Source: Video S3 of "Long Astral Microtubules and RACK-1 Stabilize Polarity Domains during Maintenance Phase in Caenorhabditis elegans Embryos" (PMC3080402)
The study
The authors film living one-cell C. elegans embryos, dissected from the worm and held under an agarose pad, and ask what the scaffolding protein RACK-1 and microtubules do in cell polarity, meaning the division of the cell cortex into different regions along the anterior-posterior axis. They deplete proteins by feeding RNAi and compare with control embryos.

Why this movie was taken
It is the untreated control for the PAR-2 experiment, to be compared with rack-1(RNAi) embryos. The embryo expresses GFP-PAR-2, a GFP-tagged PAR polarity protein; brighter means more of it. Single panel, one channel in greyscale, spinning disk confocal. Each frame is a maximum projection of 4 slices at the cortex, 0.5 µm apart. Anterior is left, posterior right. Frames are 20 s apart, so 98 frames would cover about 32 min. No clock, label or scale bar is visible in the frames supplied.

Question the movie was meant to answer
Where is GFP-PAR-2 on the cortex of a control embryo, and does its distribution change over time, including as the cell divides?

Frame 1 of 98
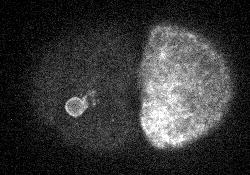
The one-cell C. elegans embryo has already broken its symmetry: GFP-PAR-2 coats the posterior cortex, filling a little under half the cell's length, and stops at a steep boundary near mid-embryo, while the anterior cortex carries little. From other work, the sperm-derived centrosomes trigger this state. Actomyosin flows toward the anterior, carrying PAR-3, PAR-6 and the kinase PKC-3 with it, and PAR-2 loads onto the posterior membrane, where it recruits PAR-1. PKC-3 phosphorylates PAR-2 and keeps it off the anterior cortex, whereas PAR-2 and PAR-1 keep the anterior proteins out of the posterior; microtubules can help PAR-2 load by shielding it from PKC-3. The two domains guide the later unequal division.

Within its domain PAR-2 is uneven, forming mottled, strand-like patches that are densest along one flank near the boundary. This may reflect uneven membrane loading or cortical texture, or partly how the curved surface meets the shallow stack. The small bright-rimmed sphere over the anterior, with specks beside it, is probably a polar body whose membrane binds PAR-2.

A faint dark groove runs just ahead of the PAR-2 edge along part of its length. It is probably a pseudocleavage furrow, a transient infolding that forms while cortical flow polarises the cell, which would place this embryo late in polarity establishment; nuclei cannot be seen to confirm it. The movie tests whether this boundary holds or moves through division, the baseline for rack-1(RNAi).

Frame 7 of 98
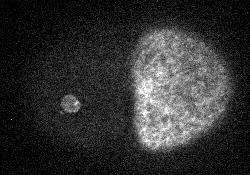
Over these two minutes the embryo relaxes a shallow furrow at mid-cell while its PAR-2 domain creeps anteriorly by about 4-5% of cell length, keeping a steep edge and a fixed posterior limit. For the first minute the furrow shows as a groove just ahead of the PAR-2 edge, 20-30% dimmer than the cytoplasm in front of it, with a slight pinch in the outline. It then fades from one flank, and by the end only a trace is left on the other. This is probably the pseudocleavage furrow, which is known to relax about when the pronuclei meet [PMC2323969], so polarity establishment would be ending.

PAR-2 is therefore probably completing its expansion or settling where it balances PKC-3. The presumed polar body moves anteriorly by a similar distance, mostly in the first 40 s, so anterior-directed cortical flow may carry part of the advance, and the unfolding groove may expose some of the rest.

Inside the domain, PAR-2 redistributes faster than the boundary moves. The dense flank patch fades within the first minute, and the brighter clusters differ from frame to frame. From other work, PAR-2 exchanges between membrane and cytoplasm and diffuses laterally, so a stable domain can have mobile contents. Most of the specks beside the polar body disappear.

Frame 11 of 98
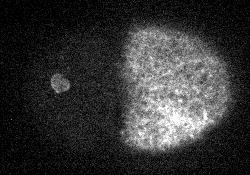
The embryo's surface moves anteriorly and brings the PAR-2 edge with it, so PAR-2 now covers about half the cell. The front gains about 4% of cell length over the interval, nearly all in one 20 s step in the second half. In that same step the presumed polar body, over the anterior, and a small PAR-2-poor gap, near the posterior pole, both shift anteriorly by about 3%. Two separate landmarks moving with the edge favours anterior-directed cortical flow, or a tilt of the cell inside its eggshell, over PAR-2 simply loading onto new membrane. A roll about the long axis alone would not do this.

In the last 20 s the polar body goes on anteriorly, ending about 7% forward, and swings sideways by roughly a tenth of the cell's width. The central PAR-2 edge instead slips back by about 2% and becomes softer, so edge and surface are not locked together; a roll or local PAR-2 loss could separate them.

PAR-2 brightens by about a tenth at the end and concentrates along one flank well behind the edge, while clusters near the boundary fade; local flow, membrane exchange or better focus may explain this. The groove ahead of the PAR-2 edge is no longer detectable, so the pseudocleavage furrow has probably relaxed.

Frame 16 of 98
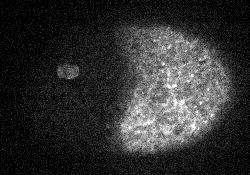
The embryo stays polarised, but the front of its PAR-2 domain changes shape. PAR-2 holds a steep mid-embryo edge at first. Around the middle of the interval it reaches furthest anteriorly on the denser flank, and over the last 40 s the central boundary retreats by a few percent of cell length. The edge is left slanted and slightly concave, with faint PAR-2 on the opposite flank, while the posterior limit holds.

The presumed polar body moves posteriorly and toward that opposite flank during the retreat, and a small PAR-2-poor gap in the domain appears to drift the same way sideways. This favours moving or rolling cortex over PAR-2 loss at the edge, and suggests that part of the earlier advance was also surface movement. Cortical flow or a relaxing pseudocleavage furrow could contribute, but no furrow is visible.

The dense flank patch spreads out and PAR-2 ends in more discrete clusters, perhaps through membrane exchange or local clustering, although focus may sharpen them.

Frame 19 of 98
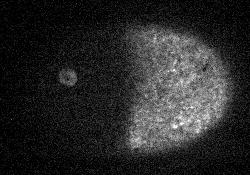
The embryo keeps its two cortical regions, but PAR-2 withdraws along its whole front. The edge retreats by about 4-5% of cell length at the centre and 3-6% along the flanks, while the posterior limit holds, and the front becomes a little less concave. Its taper also roughly doubles in width, so PAR-2 now thins gradually toward the anterior.

The cell surface does not visibly move posteriorly with it. The presumed polar body and a small PAR-2-poor gap near the posterior both shift sideways toward the denser flank, by about 5% of the cell's width, with little net movement along the axis. The embryo or its cortex is therefore probably rolling slightly about the long axis, which could bring a different stretch of an uneven boundary into view. A roll would not obviously pull back both flanks and the centre together, so PAR-2 may also be leaving the membrane at the front as PKC-3 and PAR-2 settle into balance; mid-embryo cortex dropping out of the shallow stack could look the same.

The persistent gap travels with the surface, whereas PAR-2 clusters regroup within 20 s. A dense patch briefly forms at the flank edge and then weakens, and PAR-2 ends smoother and slightly dimmer. No furrow is visible.

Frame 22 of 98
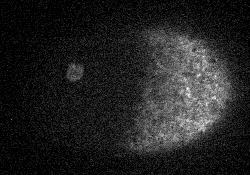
The embryo stays polarised, but its PAR-2 domain pulls back unevenly. PAR-2 withdraws posteriorly by roughly 9-10% of cell length at the centre and along one flank, and by about 4-5% near the opposite flank, where its reach at the very edge barely changes. The front is now slanted and concave again, and PAR-2 tapers off more gradually across it, with its brighter clusters lying farther back.

Surface movement explains only part of this. The presumed polar body moves posteriorly by about 3% and sideways toward the withdrawing flank, and the PAR-2-poor gap moves posteriorly by about 4% and the same way sideways. A tilt of the cell or posterior-directed cortical flow would carry both, and a slight roll could add the sideways shift. The boundary retreats about twice as far as either landmark, however, so PAR-2 may also be leaving the membrane at the front, for instance through PKC-3 phosphorylation; rolling an uneven boundary into view, or mid-embryo cortex dropping out of the shallow stack, could mimic this loss. The posterior limit holds, and no furrow is visible.

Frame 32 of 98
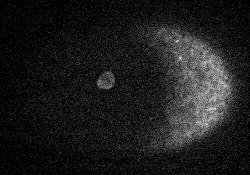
The embryo's PAR-2 front retreats posteriorly, then settles, and moving cortex explains this better than PAR-2 loss. At its centre, PAR-2 withdraws by about 10-15% of cell length, mostly within the first 60 s, and slows to a near standstill by about two minutes. The presumed polar body shifts posteriorly by about 15% with almost the same time course, so the surface is travelling at least as far as the front, although local PAR-2 removal remains possible.

From other work, anterior cortex spreads back posteriorly once polarising contraction relaxes. That could be happening here, but pseudocleavage had already flattened several minutes earlier, so the furrow's own relaxation is unlikely to be the direct cause. A tilt of the cell within its eggshell could look similar, since the posterior limit hardly moves.

PAR-2 now forms a cap with a concave front, reaching farther forward along both flanks; one flank retreats by about 10-15%, whereas the other withdraws and then partly regains faint PAR-2 at its edge. Its bright clusters keep regrouping, and for a while they are densest toward the posterior pole. No furrow is visible.

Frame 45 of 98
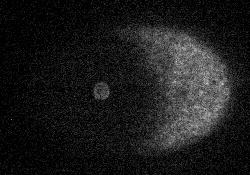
The embryo's PAR-2 front stops withdrawing and slowly re-advances, so the earlier retreat was not a lasting loss of the domain. PAR-2 regains about 10% of cell length along one flank and about 5-7% at the centre. Faint PAR-2 at the flank's edge leads, creeping forward within the first two minutes, and the denser PAR-2 beside it and at the centre follows in the second half. The opposite flank pulls back before recovering, and the posterior limit holds.

Moving cortex explains part of this. A small PAR-2-poor gap near the posterior drifts anteriorly by about 3%, and the presumed polar body shifts sideways by nearly a tenth of the cell's width, ending about 2% farther anterior. The advancing flank outpaces both and keeps gaining as the polar body swings partly back, so rolling alone fits poorly; PAR-2 may also be loading or diffusing forward there until PKC-3 checks it.

PAR-2 briefly concentrates toward the posterior pole, then becomes smoother and dimmer. Its clusters probably disperse through membrane exchange as the cortex quiets, though bleaching could explain the dimming. Still no furrow is visible.

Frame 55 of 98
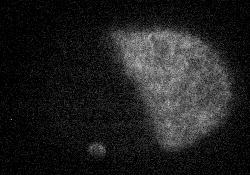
The embryo appears to be turning its surface abruptly about its long axis, carrying an uneven PAR-2 boundary into a new view. For about 160 s the presumed polar body barely moves and PAR-2 keeps its concave front near where it had re-advanced. The edge then sharpens, as the faint PAR-2 fringe along one flank draws in. Within the next 40 s the polar body swings sideways by nearly half the cell's width, and PAR-2 reaches roughly 10% of cell length farther forward at the centre and about 15% on the flank turning into view, leaving a straight, oblique edge.

The polar body moves almost purely sideways, so rotation fits it well, although it could slip independently. In other one-cell embryos the cortex rotates directly before the contractile ring forms, and more strongly when they are compressed [PMC6803361], as they may be under an agarose pad. Passive rolling remains possible, and spindle and chromosomes are unseen. Total visible PAR-2 also rises by about 40% in those 40 s, so besides PAR-2-rich cortex rolling into view, posterior cortex may be flowing toward the equator or PAR-2 loading there. The flatter outline beside the front could be early furrowing, but no clear furrow is visible.

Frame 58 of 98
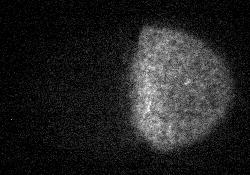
The embryo probably keeps turning and enters cytokinesis, as its PAR-2 boundary swings from oblique to nearly perpendicular to the long axis. Within the first 20 s the presumed polar body disappears past the flank it was nearing, and PAR-2 withdraws by roughly 10-15% of cell length on the opposite flank. The centre and the other flank gain several percent over the minute. This paired change fits rotation better than PAR-2 leaving one flank and loading on the other.

PAR-2 also condenses at the front: a dense patch appears within 20 s, then elongates into a band along the boundary. At anaphase, cortical flow is known to converge on the equator, which could compress the membrane carrying PAR-2; local clustering or the surface moving into focus are alternatives. The front becomes convex, with an abrupt corner at one flank, as if the future posterior cell were rounding up beside an early furrow. Anterior membrane is too dim to confirm ingression.

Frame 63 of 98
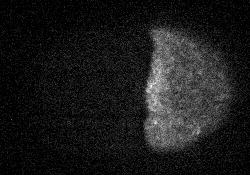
The embryo is now probably cleaving along its PAR-2 boundary, so that the posterior cell, P1, inherits nearly all the cortical PAR-2 visible here. PAR-2's soft, convex front becomes a sharp, nearly straight edge across the embryo, notched at the flanks, with at most a faintly darker strip just ahead of it. The edge sharpens first toward the flanks; a faint central bulge lingers for about 80 s and is gone by the end. That order fits a furrow ingressing unevenly and drawing the last equatorial membrane inward, which would strengthen the earlier suggestion of early furrowing, although the anterior daughter's membrane is too dim to confirm separation.

The front withdraws by about 8% of cell length at the centre, about 10% along one flank and about 6% along the other, while the posterior limit holds, and total visible PAR-2 falls by roughly a third. PAR-2 stays concentrated in the central band, then weakens somewhat and ends against the new edge. Converging cortex may have compressed it, and cortex carrying PAR-2 may have been drawn into the cleft; membrane curving out of the shallow stack, PAR-2 removal ahead of the band, or bleaching could also contribute.

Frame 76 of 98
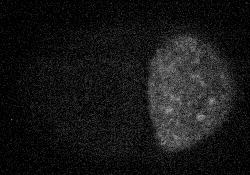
The posterior cell, P1, probably completes its separation and rounds up, keeping PAR-2 over essentially all of its visible surface. The front holds at its centre, dips inward partway through, then bulges anteriorly as both flank corners pull back by about 5% of cell length. A convex face is what a separated, rounding cell would make against its anterior sister, AB, which supports the earlier reading of cleavage along the PAR-2 boundary. AB's membrane remains too dim to confirm this directly.

PAR-2's dense equatorial band fades within about 80 s, leaving a smooth, dimmer coat. Converging flow has probably stopped, letting PAR-2 spread or exchange off the membrane, though bleaching or focus could contribute. Over the last 80-100 s PAR-2 gathers into scattered clusters, one of them ring-like by the end. These could mark renewed cortical contractility, membrane folds or vesicles. From other work, P1 repolarises before its own unequal division, but PAR-2 has not yet cleared from P1's anterior side here.

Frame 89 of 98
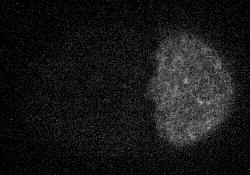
P1 keeps PAR-2 over all its visible surface for these four-plus minutes, but the balance along its axis begins to shift. Early on PAR-2 is about 1.4 times denser behind the face toward AB than near the posterior pole; by the end the two are nearly equal. The change comes mostly from the posterior, which brightens by about a third in the last two minutes while the anterior barely changes, so bleaching cannot explain it. From other work, P1 is born with PAR-2 throughout its membrane, and later actin flow and cooperative PAR-2 binding bias PAR-2 to the posterior [PMC13170641]. This could be an early step of that repolarisation, although PAR-2 has not cleared from the anterior side and a change in focus or cell tilt could also contribute.

P1's anterior face is less settled than simple rounding would predict. It becomes angular, smooths into a convex curve about midway, then turns angular again as the flanks recede, leaving a small, dimmer central bulge toward AB. Changing cortical tension in either daughter could deform their contact this way.

The earlier PAR-2 clusters, including the ring-like one, disperse within about 80 s. New spots and a short arc gather over the last 40 s, while the posterior limit holds. This turnover favours transient cortical clustering or short-lived folds over stable structures.

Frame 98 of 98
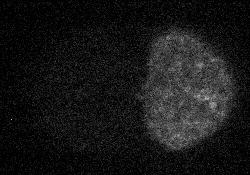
P1 appears to spread and press more broadly against AB over these three minutes, while its PAR-2 balance tips slightly further toward the posterior. Its anterior face wavers between convex and nearly straight, but ends about 4-5% of cell length farther forward at the flanks and the cell slightly wider, while its posterior limit holds. Daughters are known to flatten together after cytokinetic rounding, so cortical relaxation could explain this; focus or slight rolling could contribute.

PAR-2 clusters keep turning over: an arc forms mid-cell and is gone within 40 s, then a dense group gathers nearer the posterior pole and loosens into a dimmer strand within 20 s. Brief local cortical contraction or membrane folding would fit. Apart from these clusters, PAR-2 behind the anterior face dims by about 15%, while the posterior changes less, so the two regions end about equal. That is consistent with P1 starting to repolarise, though spreading of the anterior membrane, bleaching or tilt could add to it. PAR-2 is still far from cleared on P1's anterior side.

In this control, then, PAR-2 stays posterior despite a shifting boundary and probably passes almost entirely to P1. AB's surface shows no clear PAR-2 domain.

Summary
The one-cell embryo keeps PAR-2 on its posterior cortex and later divides near the edge of that domain. From other work, PKC-3 excludes PAR-2 from the anterior, PAR-2 and PAR-1 exclude the anterior PARs from the posterior, and actomyosin flow moves both. Symmetry is already broken at 0 min, with PAR-2 covering a little under half the cell and a shallow groove, probably the pseudocleavage furrow, just ahead of it; the groove is gone by about 3 min. The front reaches about half the cell by 3-4 min. From about 5 to 10 min its centre retreats by roughly a quarter of cell length, leaving a concave cap, then it regains 5-10% by 15 min and largely holds. At about 17-18 min the surface appears to turn abruptly and the front moves forward again. PAR-2 gathers into a band at the front by 19 min, and the front becomes a sharp, nearly straight edge by about 21 min, probably the cleavage plane. P1 probably rounds up by 25 min and carries PAR-2 over its visible surface until the end, about 32 min, with its early anterior excess evening out. The signal dims overall, at least partly through bleaching, but rises for a time around cleavage and in P1's posterior.

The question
The movie answers the first part clearly: GFP-PAR-2 occupies the posterior cortex in every frame supplied, and the anterior shows no comparable domain (frames 1, 16, 45, 63, 98). It answers the second part partly. The front shifts and changes shape (16, 32, 45), turns (55), sharpens with a dense band (58-63), and PAR-2 ends over P1's visible surface (76-98). Inheritance by P1 is therefore well supported, but AB's membrane is too dim to confirm the furrow. Rolling, focus and bleaching prevent reading boundary shifts or dimming as true gain or loss of PAR-2, and one control embryo cannot show variability or any effect of RACK-1. The paper's rack-1(RNAi) example also retreats and partly re-advances before dividing, so a retreat by itself does not distinguish the two.

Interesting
The PAR-2 front and the presumed polar body retreat together, each by roughly a quarter of cell length between about 5 and 10 min, after the groove has flattened. Moving cortex, perhaps spreading back as polarising contraction ends, could carry the boundary (moderately sure; tilting of the cell in its eggshell is the rival, and for about two minutes the front outpaces the surface landmarks, so some PAR-2 may also leave). Imaging PAR-2 with labelled myosin and PAR-6, and tracking flow in full-depth stacks, would separate these.

The surface appears to turn abruptly just before the probable cleavage, and PAR-2 then concentrates at the front. This could be the cortical rotation known directly before contractile ring formation [PMC6803361], followed by flow converging on the equator (moderately sure of turning, less of its cause). Adding histone and myosin markers would time it against anaphase; several embryos would show whether its handedness is consistent, and acute myosin inhibition whether it is active.

In P1, the ratio of anterior to posterior PAR-2 falls from about 1.4 to about 1 over the last seven minutes, while clusters, arcs and one ring come and go within tens of seconds. This may be the start of P1's repolarisation [PMC13170641] (low to moderate confidence; tilt or focus could mimic it). Filming until P1 divides, with a membrane marker and PAR-6, would show whether the trend continues and whether the clusters are contractile foci or folds.

